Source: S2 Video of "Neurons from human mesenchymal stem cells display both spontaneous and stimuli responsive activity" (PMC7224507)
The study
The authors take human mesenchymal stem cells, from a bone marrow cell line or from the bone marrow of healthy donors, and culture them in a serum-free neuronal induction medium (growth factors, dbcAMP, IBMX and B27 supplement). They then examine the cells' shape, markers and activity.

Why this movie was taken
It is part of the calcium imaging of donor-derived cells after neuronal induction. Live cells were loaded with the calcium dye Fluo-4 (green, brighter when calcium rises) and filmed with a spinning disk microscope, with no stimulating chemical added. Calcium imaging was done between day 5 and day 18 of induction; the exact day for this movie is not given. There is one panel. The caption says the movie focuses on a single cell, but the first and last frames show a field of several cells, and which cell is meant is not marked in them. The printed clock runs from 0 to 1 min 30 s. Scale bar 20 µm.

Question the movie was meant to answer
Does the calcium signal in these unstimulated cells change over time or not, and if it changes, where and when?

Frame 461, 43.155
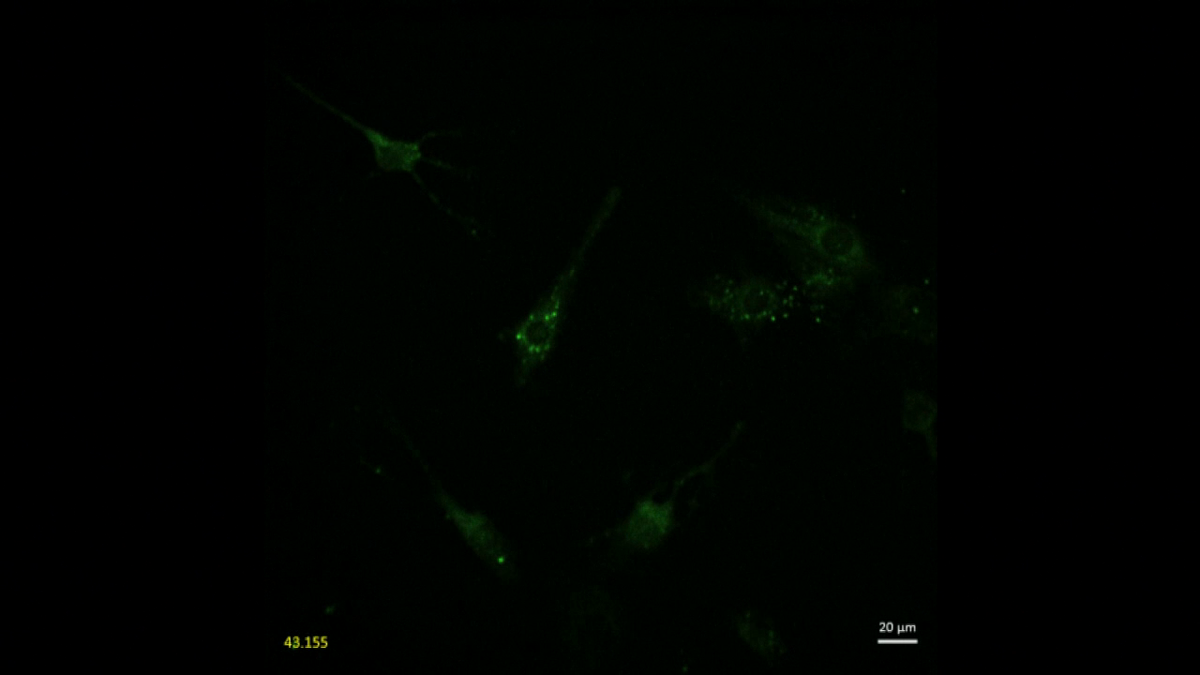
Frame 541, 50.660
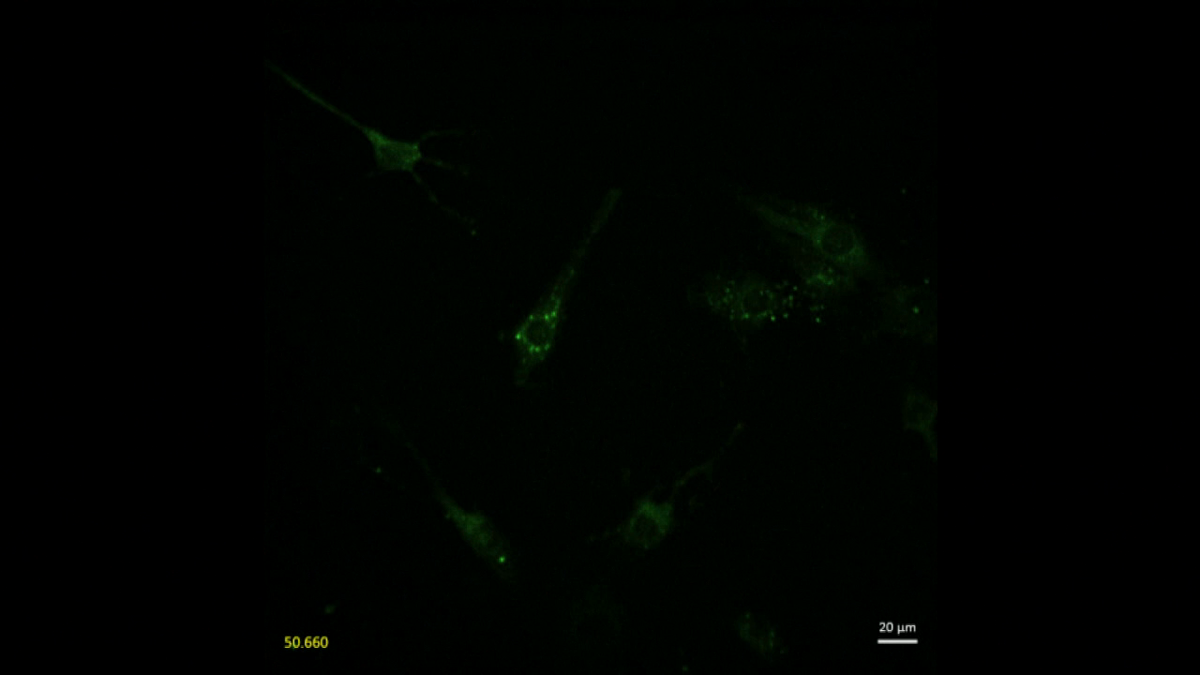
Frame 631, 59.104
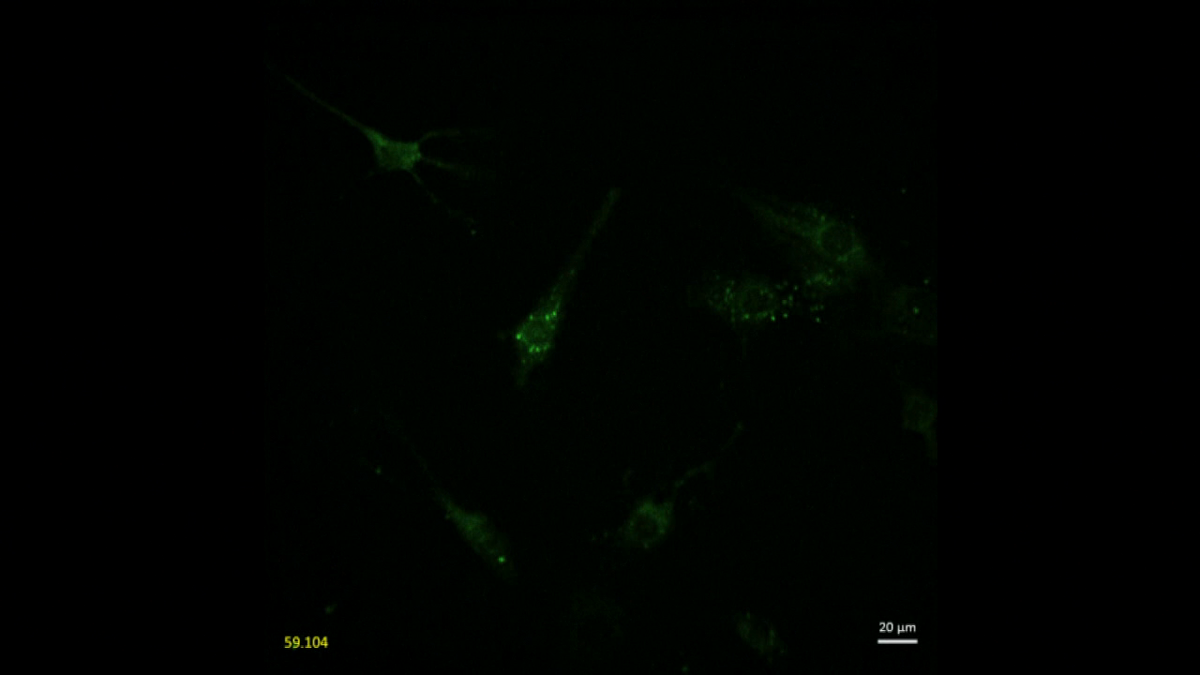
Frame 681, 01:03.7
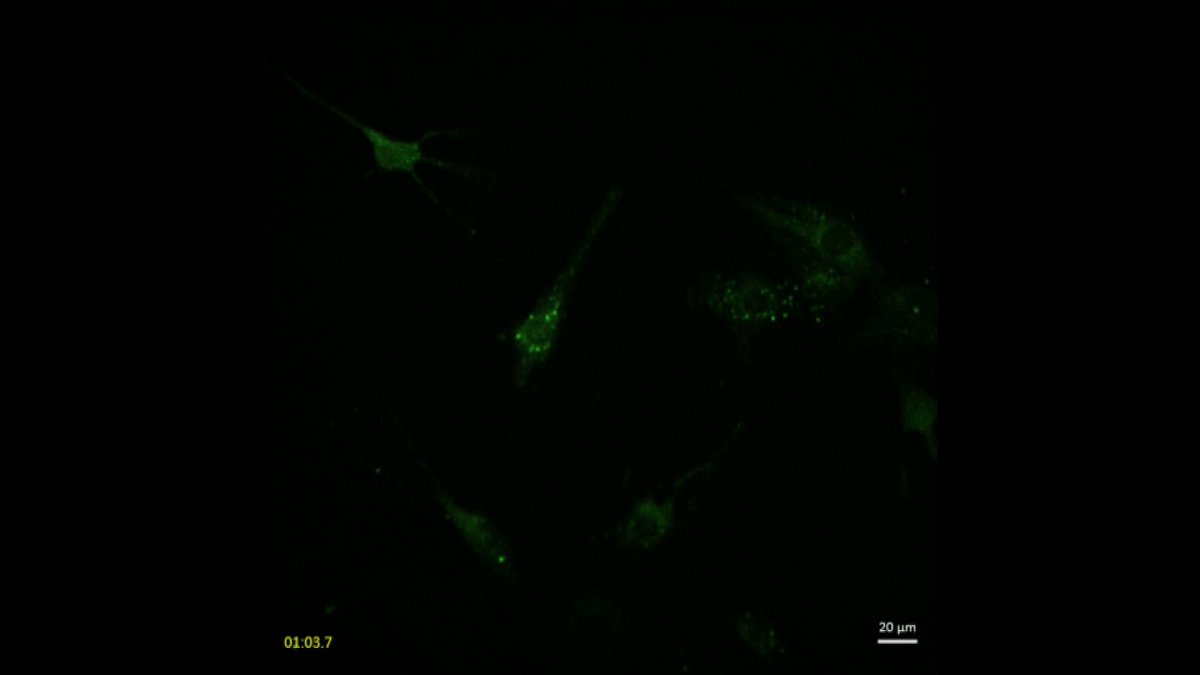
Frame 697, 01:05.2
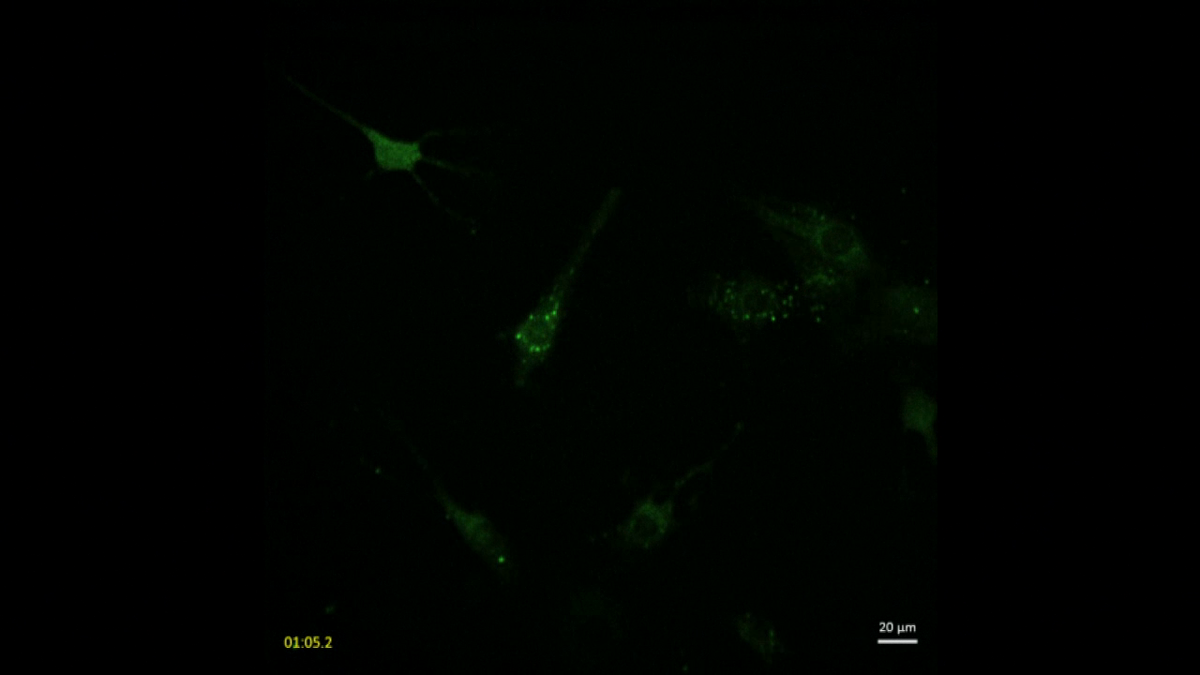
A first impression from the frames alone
A calcium wave runs toward the cell body and stops at the junction, and about 15 s later the same process fills in the opposite direction. Seen: the outer stretch brightens at about 49.2 s and the front covers some 45 µm in about 2 s (roughly 20 µm/s). It reaches the base at about 51.1 s, the body barely changes, and the process then fades. At about 1:06 the body is already bright and the base of the same process brightens after it. Known: 20 µm/s is in the range of waves regenerated by ER channels and far slower than an action potential. Inference: the process is excitable in both directions, and the larger volume and stronger clearance of the body can block an incoming wave. The wave could also have started outside the field.

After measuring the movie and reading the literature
Calcium wave dies before entering cell body
In one unstimulated, neuron-like cell made from a donor's stem cells, a slow calcium wave ran about 60 micrometres down the long arm toward the cell body, weakened on the way and was lost at the junction; about 15 seconds later the body lit up and briefly lit only the nearest part of that arm.

Calcium waves can run along thin cell processes at tens of micrometres per second, and they need not enter the cell body. The first reader saw one such wave in a donor-derived, neuron-like cell. No drug, voltage record or raw data is available, so its cause cannot be tested here, and it was seen once in one cell.

The wave itself holds up. A slanted front enters at the field edge and covers nearly 60 um between about 49.4 and 51.7 s, about 24 um/s. Width, position and drift do not explain it. A video keyframe falls inside the event, but the front had already moved from 0 to 28 um before it.

It does not reach the body in any measurable way. Over 50.5-55.3 s the process is 25 sd above baseline, the base 0.3 and the body 0.7. The stop is less abrupt than described: summed signal per column halves over the inner 30 um before vanishing within a few um of the base. Dilution alone would predict about 900 units in the base; 131 were seen, with quiet-time sums up to 500. So dilution is unlikely but not excluded. At 65-66 s the body leads, the base follows by about one image, and the outward spread fades within about 27 um. The process does not fill.

Other arms of the same cell have events too. Of four arm episodes, two had no body rise, one (right branches, 15 s) had a small late one, and one (right branches, 56 s) preceded the burst. What triggers the burst remains open. The right branches rise just before the body, but the body does not light from right to left, the long arm is still raised, and two neighbouring cells rise near 57 and 60 s.

I conclude that this wave failed at or just before the body (85%) and that arms of this cell can act as partly separate compartments (70%). Store release is likely (60%) but inferred. Clearance by the body and two-way excitability are not shown. The pattern did not repeat clearly in S3, 0 of 6 processes.

The source prints this cell at 53 and 66 s and calls it signal transmission through a single neuron. It shows both states but not the direction, the failure or the other arms; the flat base between them argues against simple passage. Process events and propagation are known in human NT2-derived neurons and process compartments in glia. What is left as new is one instance in an MSC-derived cell.

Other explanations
1. Focus, movement or codec step: 3%. Against: a check and the front before the keyframe.
2. Wave enters the body but is diluted below detection: 12%. For: a few um of base rise, noisy base null sums up to 500. Against: base 131 where about 900 is expected; body flat until about 56 s.
3. Body burst triggered by the long-process wave after a delay, as the paper's figure implies: 25%. For: the process is still raised at 56-57 s (13.8 sd), and the left third of the body, which faces it, first passes 3 sd at 57.7 s, not later than middle and right (58.2 s). Against: the intervening base stays flat until about 64 s.
4. Body burst triggered by the right branches: 40%. For: they rise at 55.8 s, just before the body. Against: no right-to-left order in the body; the upper right branch rises inner before outer (57.2, 57.7 s); a similar, stronger event at 15 s gave no burst.
5. Shared outside or body-intrinsic trigger: 35%. Central cell rises at about 57 s, right-edge cell at about 60 s. Rivals 3-5 explain the burst, not the stop.
6. Action potentials with uneven calcium entry: 10%. Against: front of tens of um/s, seconds-long events; voltage not recorded here.
7. Another cell's fibre over the process: 3%.

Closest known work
Nearest opened: PMC3342170 (passages read): human NT2-derived neurons, spontaneous calcium rises in processes and activity propagating along them. Same: human stem-like cells, unstimulated, process events. Differs: no inward wave failing at the body in the passages read; evoked signals TTX-sensitive.
PMC8806189 (passages read): Mueller glia side processes have calcium events independent of the stalk, global events lag. Same: process compartments. Differs: retina, glia, many driven by retinal waves.
PMC6045568 (passages read): model of stable and abortive neuronal calcium waves set by ER radius and receptor density. Same: waves that fade out. Differs: theory, about 1 um/ms, and thin-to-thick travel expected to be favoured.
PMC5671755 (passages read): spontaneous calcium transients in human midbrain stem cells; no process waves in the passages found.
PMC5397732, PMC4203723 (abstract openings only): undifferentiated hMSCs oscillate spontaneously.
From memory, not found by search: neurite-versus-soma calcium transients and IP3 waves starting in neurites of PC12 and neuroblastoma cells, a close precedent.
Left as new: only the instance, an inward wave lost at the body in an MSC-derived neuron-like cell.

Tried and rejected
Focus, drift and keyframe steps as causes. My own first claims, now narrowed: that the burst spread in from the right side of the body (left third rises no later); that dilution was excluded by a factor of ten (now 131 seen, about 900 expected, noisy null); that the 15 s event left the body silent (2.7 sd late rise). S3 process by process: 0 of 6 clear, 1 ambiguous. S4 as a strict negative control: processes cannot be isolated. The lower-middle cell spreads outward from the body. Searches on radial-glia and dendrite waves gave no closer match.

